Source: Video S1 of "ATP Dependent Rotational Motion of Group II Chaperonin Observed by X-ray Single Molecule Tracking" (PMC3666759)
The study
The authors use diffracted X-ray tracking (DXT) to follow motions of single molecules of the chaperonin from the archaeon Thermococcus strain KS-1, a ring-shaped protein-folding machine with a built-in lid, and test how ATP affects them.

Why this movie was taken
It shows typical raw data without and with ATP. No cells are filmed. Purified mutant chaperonin (D263C/C366S, a cysteine at the tip of each lid protrusion) is fixed on a gold-coated film and labelled with gold nanocrystals (20-70 nm), at about 60 °C. Under white X-rays, each bright spot is a Laue diffraction spot from a nanocrystal, so its position reports crystal orientation, not location in the sample. Upper half: 0 mM ATP, tracked spots in blue circles. Lower half: 2 mM ATP, red circles. Arrows mark the radial direction (2θ, tilting) and the concentric direction (χ, twisting). Images were modified to clarify spots. 36 ms per frame; no clock or scale bar.

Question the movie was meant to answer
How do the diffraction spots move, radially and concentrically, without and with ATP?

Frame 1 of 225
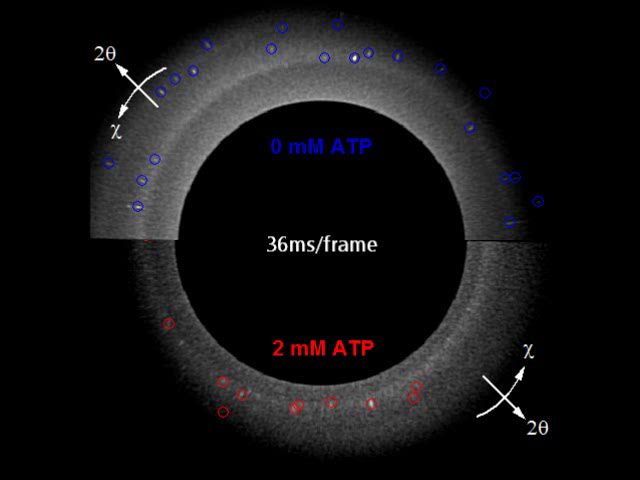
The group II chaperonin of Thermococcus KS-1 is a protein-folding machine of two stacked, back-to-back rings, each enclosing a cavity. Every subunit has an ATP-binding equatorial domain, a hinge-like intermediate domain and an apical domain ending in a helical protrusion. In this family, work elsewhere shows that ATP binding and hydrolysis drive the subunits to bend inward, so the protrusions meet as a built-in lid over the client protein; product release lets it reopen. Here the engineered cysteine at each protrusion tip offers gold a thiol anchor, probably tethering one ring to the film while a nanocrystal rides on the other. Tilting of the crystal should move its spot radially (2θ), and twisting should move it concentrically (χ), so the experiment asks which motions ATP adds to thermal jitter at about 60 °C.

About twenty spots are circled without ATP and about ten with 2 mM ATP, each reporting one nanocrystal lattice orientation. Their scatter reflects differently oriented crystals, not open or closed lids, and the differing counts do not measure activity. The ATP-free rings are presumably open and only fluctuating; those with ATP may be at various stages of their cycles. One frame cannot show either, so this is the reference for motion.

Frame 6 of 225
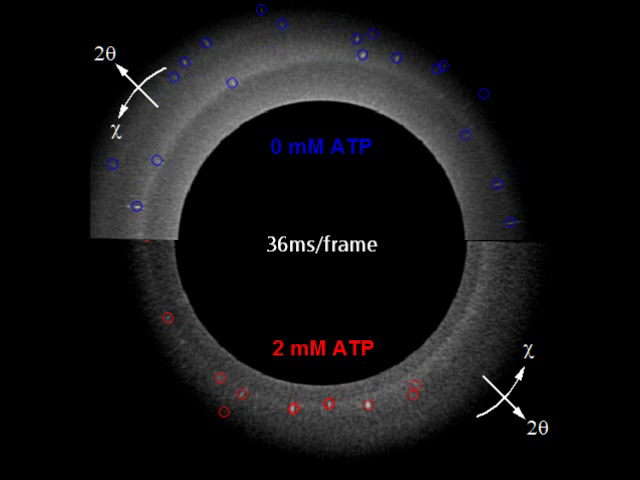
The chaperonins differ between conditions from the first step, but only the half with ATP can be read as ordinary motion. Without ATP, the whole set rearranges within one exposure: about a third of the circled spots stay put, while more than half have no spot close by any more. Thermal wobble of separate apical domains and linkers should not reorient most crystals at once, so this is probably a shared disturbance, or two exposures that did not follow one another. The unmoved spots argue against a shift of the whole pattern. Individual tilts cannot be followed across this step.

With 2 mM ATP, about four spots shift mainly along χ in the same sense, against the drawn arrow, while others hardly move. These crystals are twisting more than tilting. ATP-driven ring rotation could do that, but so could chance, and one step cannot separate them. The near-still neighbours argue against whole-sample drift.

The pattern holds still and then changes abruptly, so each exposure is shown over several video frames, and video frame counts cannot give rotation speeds.

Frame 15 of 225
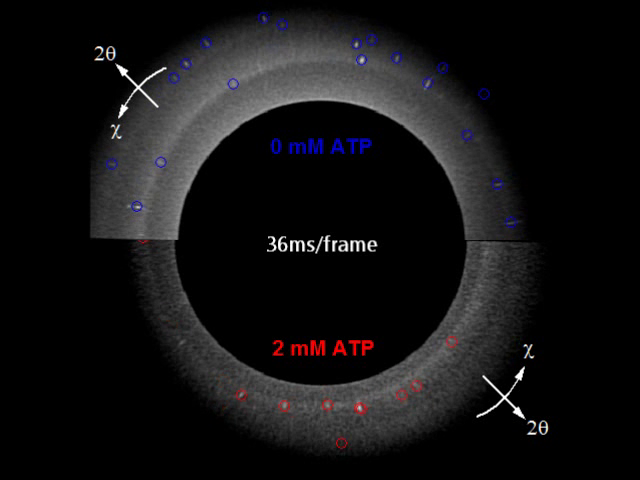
The ATP-free complexes now tilt with little twist. At least six spots move inward along 2θ, the largest in two successive steps along almost the same radius, while many barely shift and one or two edge outward. The clear movers go the same way in both steps, which looks more like strained apical domains or linkers relaxing than like rapid thermal jitter. The lean need not mean lid closing, since spot direction also depends on how each crystal is oriented and attached.

With 2 mM ATP, three complexes twist about 3° along χ, again against the arrow. Two make most of the turn in the first step and one in the second, so these molecules are not exactly in step; others hardly rotate. The repeated sense makes chance less likely and is compatible with ATP-driven ring rotation accompanying lid movement, but three spots cannot establish it. Several spots with ATP disappear and two appear elsewhere, so crystals are probably rotating through the detectable orientations and most tracks are brief.

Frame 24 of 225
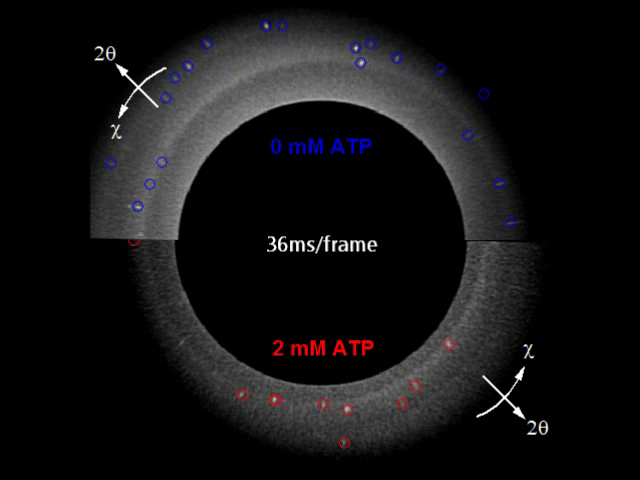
With 2 mM ATP most twisting complexes keep the same sense, against the χ arrow. Two crystals turn about 3.5-4.5° with little 2θ change, and three more turn about 1-1.5°. One of the large turns is split almost evenly between two steps, while the other comes mostly in the first. Rotation about the beam axis shifts every spot in the same χ sense whatever its lattice orientation, so the agreement fits rings standing on the film and turning about their axes, possibly with the lid cycle. The agreement is not complete: a crystal only recently in view turns about 1.5° the other way while tilting inward, then half recovers. ATP does not abolish tilting either, as another spot moves clearly outward.

Without ATP, twist stays below about 1°. About seven spots tilt inward, mostly the same ones as before, while most of the rest barely shift. Neighbours slide by unequal amounts, so a tilt of the whole film cannot explain it. Such one-way sliding from step to step favours slow relaxation of lid regions or linkers over random wobble.

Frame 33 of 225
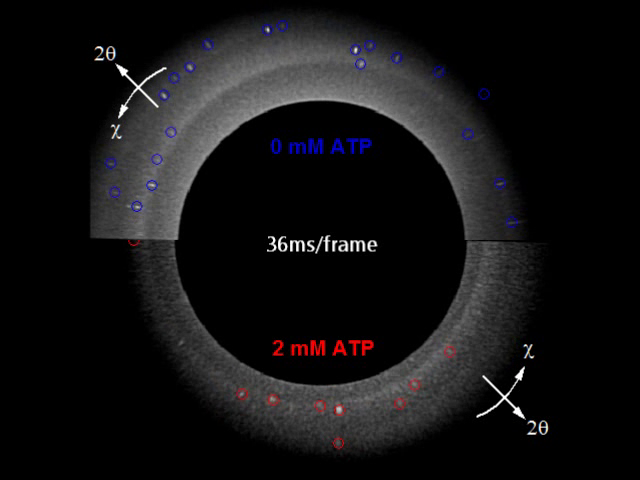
With 2 mM ATP, the chaperonins keep turning in the same sense, against the χ arrow, but unevenly. One crystal twists about 3°, two about 2° and three about 1°, while two stay fixed to within the tracking error. Those fixed crystals rule out a turn of the whole film. The movers share a direction but not an amount, as expected if each ring or tether resists differently; subunits rocking and swinging the lid protrusions around the ring axis is one possible drive. One crystal twists and also tilts outward, so the rotation is combined with flexing.

Without ATP, tilting still dominates and twist is negligible. The spots that were sliding inward continue, by smaller amounts than before, so the inward lean persists for those complexes. One bright spot, recently come into view, slides outward instead. The largest outward shift belongs to a faint spot lying on the gold film's own scattering ring, where a track is easily lost. Opposite tilts in different complexes still argue against a tilting film, but the steady slides point to relaxation. Two new ATP-free spots appear, probably crystals rotating into detectable orientations.

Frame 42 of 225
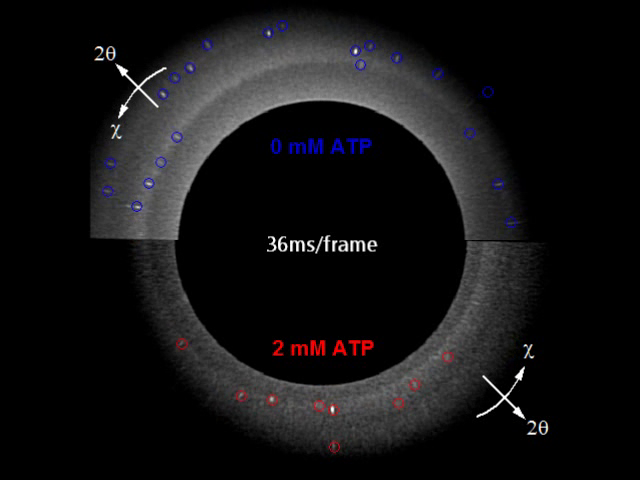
With 2 mM ATP, most chaperonins slow down and only a few keep turning. The strongest reporter twists about 2° against the χ arrow, in two near-equal steps at almost constant 2θ. The crystal beside it turns about 1° and tilts outward, while at least four others shift by 0.5° or less. A ring waiting on its own ATP binding, hydrolysis or release would pause like this, though chance or a restraining gold linkage could also hold a crystal still. The newly circled complex is not a new arrival; its spot was already visible, almost stationary. One other track disappears.

Without ATP, complexes tilt in both directions with under 1° of twist. A new spot near the gold film's ring moves well inward in two steps along a single radius, and two adjacent complexes tilt outward. The clear spots that slid inward before still do so, in smaller steps. Opposite tilts rule out a common film tilt, while the shrinking one-way steps suggest each complex settling towards a resting orientation.

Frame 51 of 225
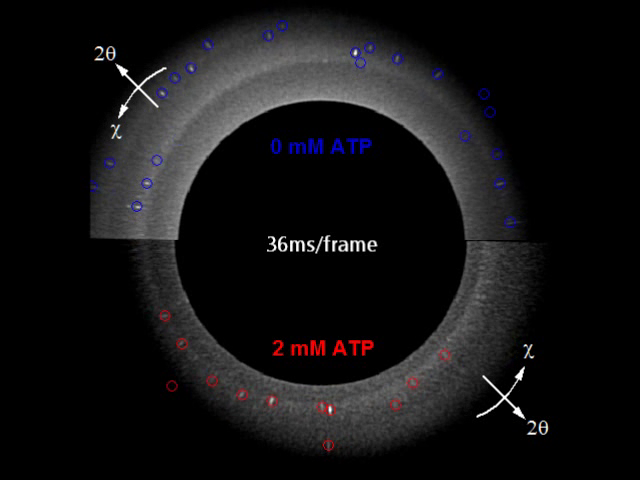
With 2 mM ATP, the chaperonins resume twisting after the relative lull, but no longer all in one sense. Four or five crystals turn about 0.5-1.7° against the χ arrow. The outermost of the central group makes most of its turn in the second step and tilts inward; the strongest reporter adds about 1°. Its neighbour turns about 1° the opposite way, mostly in the first step, so the shared sense is a bias, not a rule. Lid reopening could produce a reverse turn, but so could thermal recoil of the tether. Two other complexes tilt inward with almost no twist, so flexing continues in ATP.

Without ATP, twist stays below about 0.5° while tilts go both ways. One complex makes the largest tilt, outward to the edge of the recorded pattern and mostly in the first step; others drift inward by ever smaller amounts. Such nearly pure, one-way tilting fits lid regions or linkers relaxing after being displaced better than jitter about a fixed position. Spots newly circled in both conditions probably mark crystals entering detectable orientations.

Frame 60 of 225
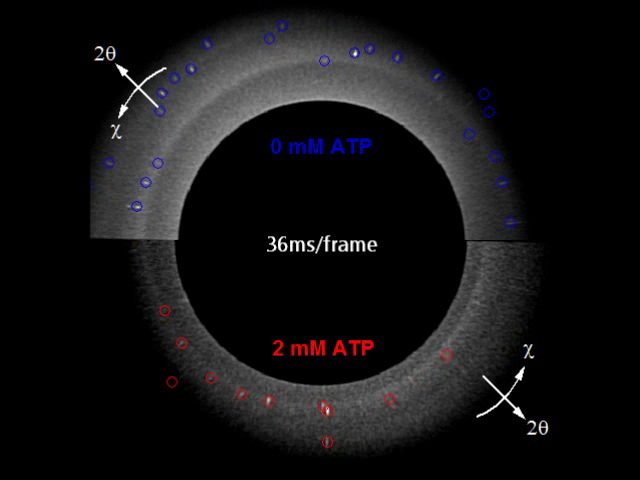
With 2 mM ATP, the chaperonins keep the twisting bias: about six crystals turn roughly 1-1.5° against the χ arrow, one of them a circle at the dark outer margin whose spot is barely resolved. The strongest reporter and one other cover their 1° in two similar steps. Such gradual turning fits rings being carried round by subunit rocking better than one all-or-none lid snap, though biased thermal motion could look alike. The complex that turned backward earlier creeps about 0.3° further that way without rebounding, so its reverse turn was not just a one-step flicker. Others barely rotate.

ATP-bathed complexes also flex: one tilts well inward, more in the first step, while twisting 1°. A nearby one tilts outward before its track ends, probably because its crystal left the detectable orientations.

Without ATP, small tilts in both directions dominate; one spot moves outward off the recorded area, and a newly visible bright one slides inward. Twist stays below about 1°. The longer-followed spots have nearly stopped, so these complexes are settling rather than flexing steadily. Two tracks begin, with no visible link to those that end.

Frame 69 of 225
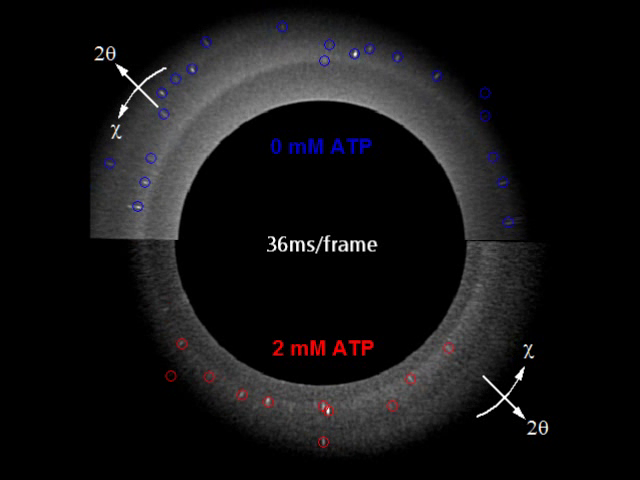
With 2 mM ATP, the chaperonins twist less uniformly than before. Three crystals turn about 0.5-1.5° against the χ arrow, but the largest twist, about 2°, goes the other way and builds over both steps, with some inward tilt in the first. This second complex turning in reverse weakens my one-way reading. Different rings could be closing and reopening at different stages of their cycles, or thermal twisting could be outweighing a modest ATP-driven bias. The strongest reporter almost stops. Another complex tilts outward in two steps with no measurable twist, so ATP leaves flexing intact. A newly circled spot was already faintly visible at the same place, so it is not a new arrival.

Without ATP, twist stays near or below 0.5°. Two complexes slide inward and many hardly move. The outward shift that looks largest is again a faint spot on the gold film's ring and is not a safe reading of one complex. The clear spots now move mainly when a crystal has only recently come into view, as expected if each is still relaxing.

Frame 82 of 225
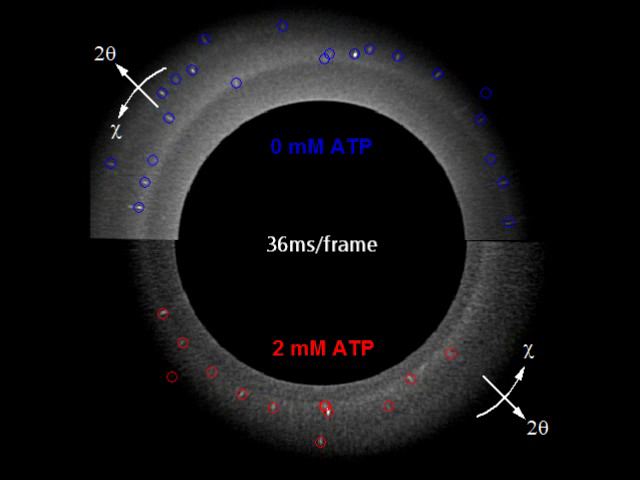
With 2 mM ATP, most chaperonins twist little: three crystals turn about 1° against the χ arrow, two of them gradually, while about half, including the strongest reporter, hold nearly still. The largest twist, just over 2°, again runs the other way; it comes suddenly in the last step and includes outward tilt. A ring could be reopening its lid, or a strained tether slipping between two preferred positions, though one late jump could also be a switch to a neighbouring crystal's spot. Either way, the one-way bias stays weak. Another complex tilts inward with no net twist, so ATP leaves flexing intact.

Without ATP, twist in the clear spots stays near zero. The largest tilts slide steadily inward along one radius while the closest neighbour of one edges outward; several others have almost come to rest. Smooth slides of this kind indicate slow relaxation of a flexible apical domain or linker, with only slight jitter superimposed. One crystal in each condition newly enters a detectable orientation.

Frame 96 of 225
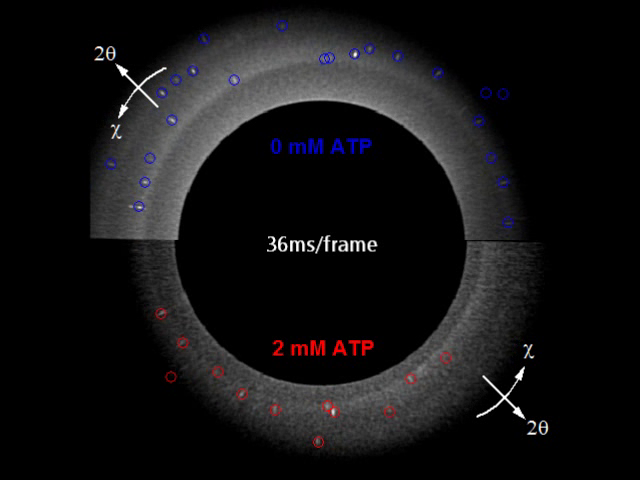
With 2 mM ATP, several chaperonins now turn back, twisting along the χ arrow. The strongest reporter, which had mostly turned the other way, reverses by about 2° in three growing steps at nearly constant 2θ. Its neighbour turns about 1°, mainly in the last step, another turns almost 1°, and a fourth twists about 1.5° while tilting inward. All four advance by 0.6-1° in that same last step, so the reversal is partly shared. My one-way bias therefore does not hold here. Lid reopening would undo the twist of closing, but a strained tether relaxing could look the same. The outermost of the central group turns about 0.6° the other way and others stay still, which argues against whole-film rotation. One more net turn against the arrow is uncertain because its track lapsed and was then recircled. Another complex tilts outward, partly back, then outward again, so it wobbles with little twist.

Without ATP, twist stays near zero. Three complexes move inward by small amounts and two outward, while most hold their positions, consistent with slow settling plus slight flexing.

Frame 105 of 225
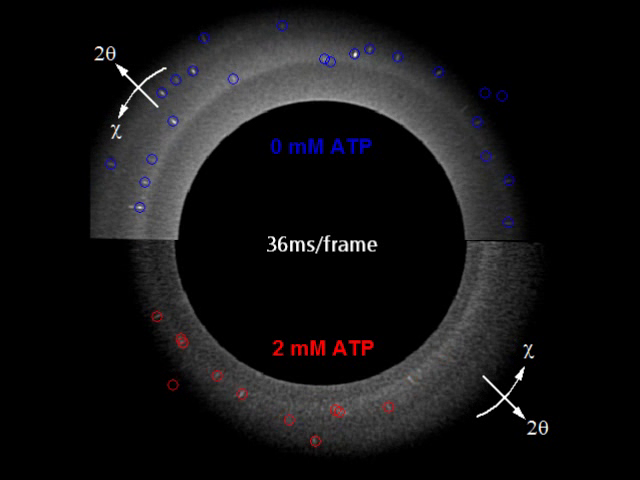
With 2 mM ATP, the reverse twisting seen last time spreads and grows, so the chaperonins can turn far in either direction. Four complexes now twist along the χ arrow during the same two exposures. The largest turns about 5° in two similar steps while tilting outward, though its spot becomes faint in the second. The strongest reporter adds roughly 2°, mostly early; its neighbour turns about 2.5° steadily. In earlier flash-ATP experiments on this chaperonin, the closing twist came 2-6 s after ATP binding and was later reversed (PMC5413064). Reopening of rings that closed before the recording is therefore possible, but unrelated cycles should not turn several complexes together. Twisted tethers released by a common disturbance would. The outermost of the central group still edges almost 1° the other way and the fixed ones do not move, so the film is not turning as a whole. Others mainly tilt, two outward and one inward. One circle disappears although its spot persists, so that lost track is not a detached crystal.

Without ATP, a few small tilts go both ways, the largest outward. One faint complex twists about 1° while tilting inward, the most twist seen there, so some twist occurs without ATP.

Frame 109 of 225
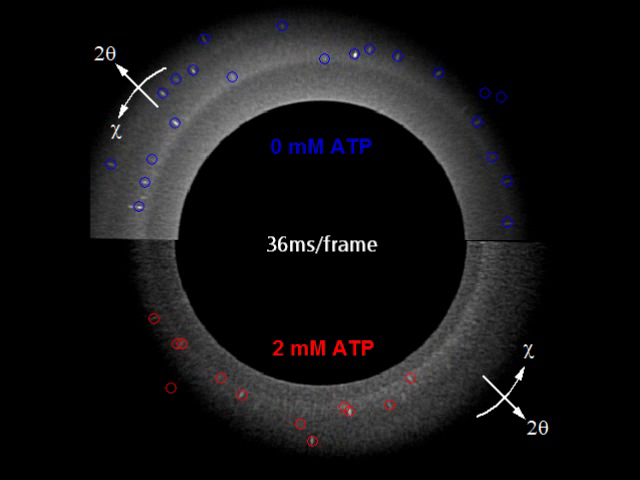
With 2 mM ATP, the reverse twisting continues for a third interval, now in a single step. Three complexes turn about 3-3.5° along the χ arrow with little 2θ change: a pair with closely spaced spots and a faint one, probably the complex that made the 5° turn last time. Another twists about 1.5° at constant 2θ. These turns fall within the same 36 ms exposure, so these complexes are moving together. Separate molecules at different points of an ATP cycle would not be expected to do that; a common mechanical pull on loosely held crystals, or several spots coming from one crystal, could. Lid reopening is therefore not the simplest explanation. The outermost of the central group still goes about 1° the other way and the fixed spots stay fixed, so the film itself is not rotating. Two or three further complexes mainly tilt outward, so ATP adds twist to the flexing. The newly circled spot, already visible, had only lost its track.

Without ATP, nearly all complexes are at rest. The largest tilt is outward, with about 1° of twist, in a faint spot; one other slides outward smoothly. One track ends.

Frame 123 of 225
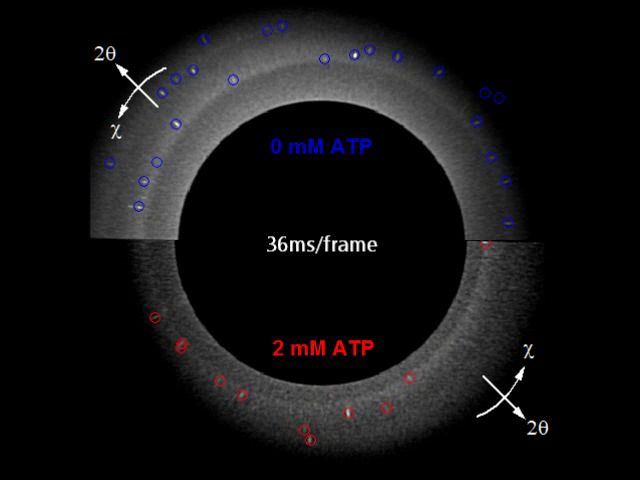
With 2 mM ATP, the run of reverse twisting breaks up and the chaperonins turn modestly in both directions. One complex twists about 1.5° along the χ arrow, mostly early. Another turns as far but haltingly, slipping partly back midway before turning again with a marked outward tilt. A third drifts more than 1° against the arrow. The strongest reporter turns about 1° against it and then partly recovers, and several complexes hardly move. Such hesitation fits a flexible lid and tether fluctuating thermally around any ATP-driven change, so the earlier reverse turns do not establish progressive lid reopening. Two pairs of tracks converge, meaning similar crystal orientations rather than touching molecules; one of these tracks then ends, as does another at the edge.

Without ATP, tilt still dominates but is small. Two complexes stay almost still, then move inward together in the last step; both spots are close to the gold film's ring, where positions are less certain. The others have nearly settled. One newly tracked crystal, faint, twists about 1°, again without ATP.

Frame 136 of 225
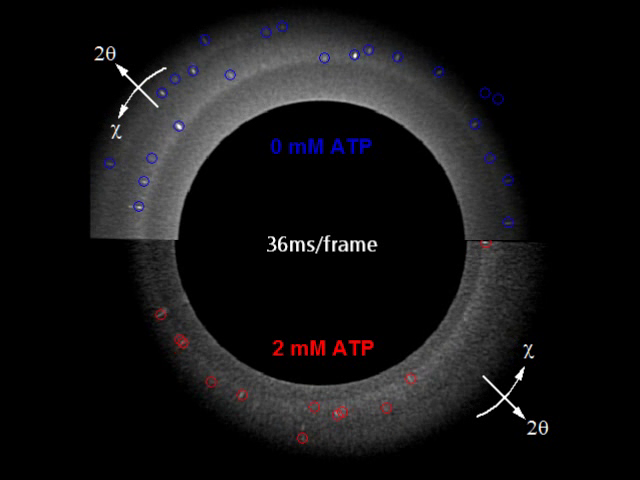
With 2 mM ATP, the chaperonins swing back to turning against the χ arrow. About four complexes twist roughly 2° that way, and all make their largest turn in the same last step, so this change of direction is shared too. The strongest reporter, which had hovered, creeps about 1° and then jumps further; its final turn is uncertain (2-4°) because a second track now sits beside it. One crystal also tilts outward; one of the close pair tilts outward, then returns as it twists. At least four others barely rotate, so the film is not turning. Only about 1.1 s of exposure has passed, while the closing twist in earlier flash-ATP work on this chaperonin came 2-6 s after ATP binding (PMC5413064). Twisting back and forth this quickly is therefore unlikely to be repeated lid cycles; thermal or mechanical twisting of the tethers is at least as likely.

Another complex seems to tilt inward without twisting, but its track converges on a bright neighbouring spot and may have switched to it. One track ends and one begins.

Without ATP, two complexes tilt outward, the clearer in small successive steps, while others edge inward. Clear spots twist about 0.5° or less, consistent with late relaxation plus slight flexing.

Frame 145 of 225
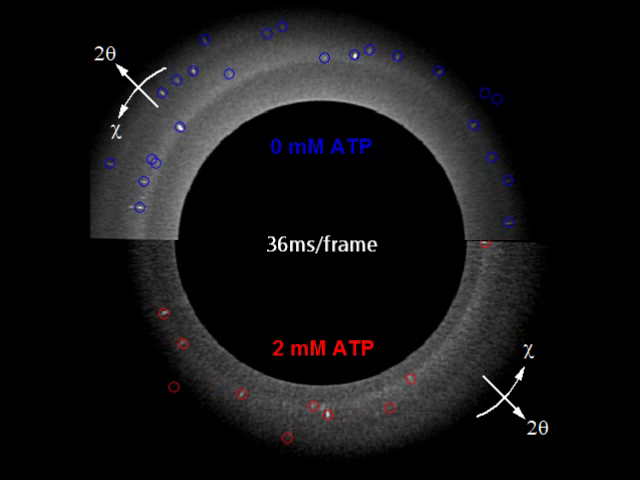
With 2 mM ATP, two chaperonins keep twisting against the χ arrow while others go their own way. One crystal turns about 4° in two near-equal steps at nearly constant 2θ, though its spot is faint. The strongest reporter adds about 3°, mostly in the first step; the second track beside it ends, so its renewed turn is now clearer. Two others twist about 1-2° along the arrow early on, and about four barely rotate, so here the complexes are not in step. Gradual turning fits ATP-driven subunit rocking around the ring axis, but thermal twisting of a loose tether could look alike. Another complex tilts inward with no twist.

One complex that turned along the arrow then loses its track, and a circle appears much farther out, at the dark margin. This jump is too large to read safely as a tilt and probably marks a different crystal or a false track.

Without ATP, only small tilts occur, mostly inward, the largest outward. Twist stays below about 0.5°, and most complexes now hold their orientation from step to step.

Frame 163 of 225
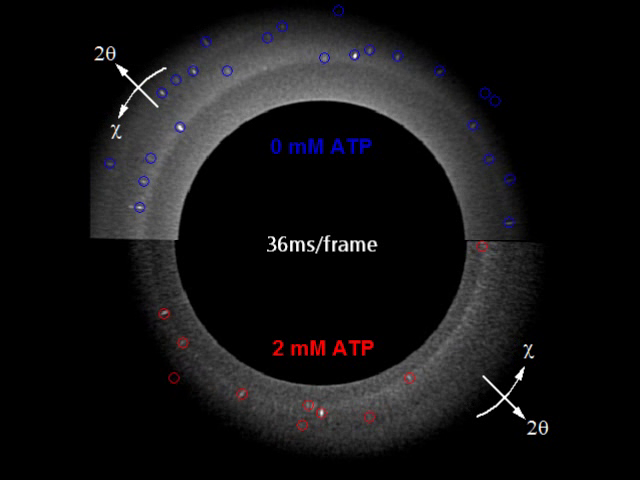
With 2 mM ATP, chaperonins again twist mainly against the χ arrow, and this time some turn steadily. The strongest reporter and its neighbour each rotate about 2° over several small, same-direction steps at nearly constant 2θ. Another turns about 1° in the last step. A circle at the dark margin also shifts about 2° and inward, but its spot is hardly visible and it should not be counted. About four hold still, so the film is not turning. This renewed bias fits subunits rocking around the ring axis, although a slowly relaxing tether could also turn a crystal gradually. One apparent 7° turn is unsafe: most of it falls in a gap when the track was lost, so the recircled spot may be another crystal. A second track ends and a new one starts, with no established link.

Without ATP, one complex tilts inward and one outward by successive small steps, and almost all the others are at rest with almost no twist. An outward-and-back shift belongs to a faint spot by the gold film's ring and is weak evidence for thermal flexing about a preferred position.

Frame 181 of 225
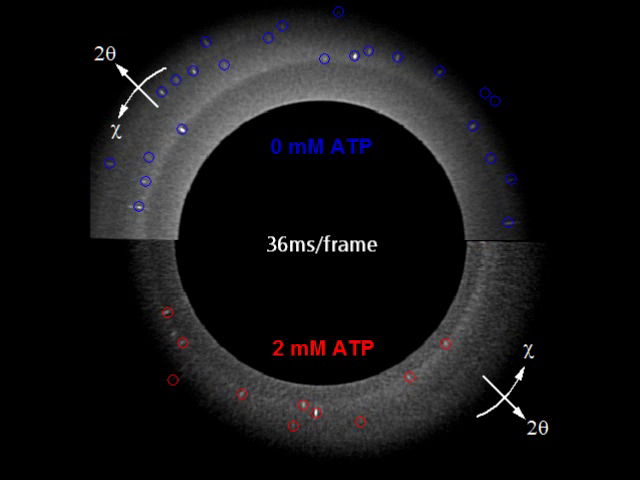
With 2 mM ATP, four chaperonins twist together against the χ arrow, and none clearly turns the other way. The strongest reporter and its neighbour each rotate almost 2° at nearly constant 2θ, building on their last turn. A third turns about 3° and then stalls, while a fourth turns about 3° while its tilt wobbles outward, inward and outward again. Such stepwise turning with superimposed wobble fits an ATP-driven rocking of subunits around the ring axis, on top of thermal flexing. A slowly unwinding tether remains possible, especially as the earlier reversals show no permanent direction. Three others stay still, which excludes uniform film rotation, and another tilts inward late without twisting. One track ends and one begins far from it, probably different crystals.

Without ATP, the largest motion is a steady outward tilt along one radius. The others shift very little, with almost no twist. A long slide in one direction while its neighbours rest fits one lid region or linker still relaxing, rather than wobble shared by all complexes.

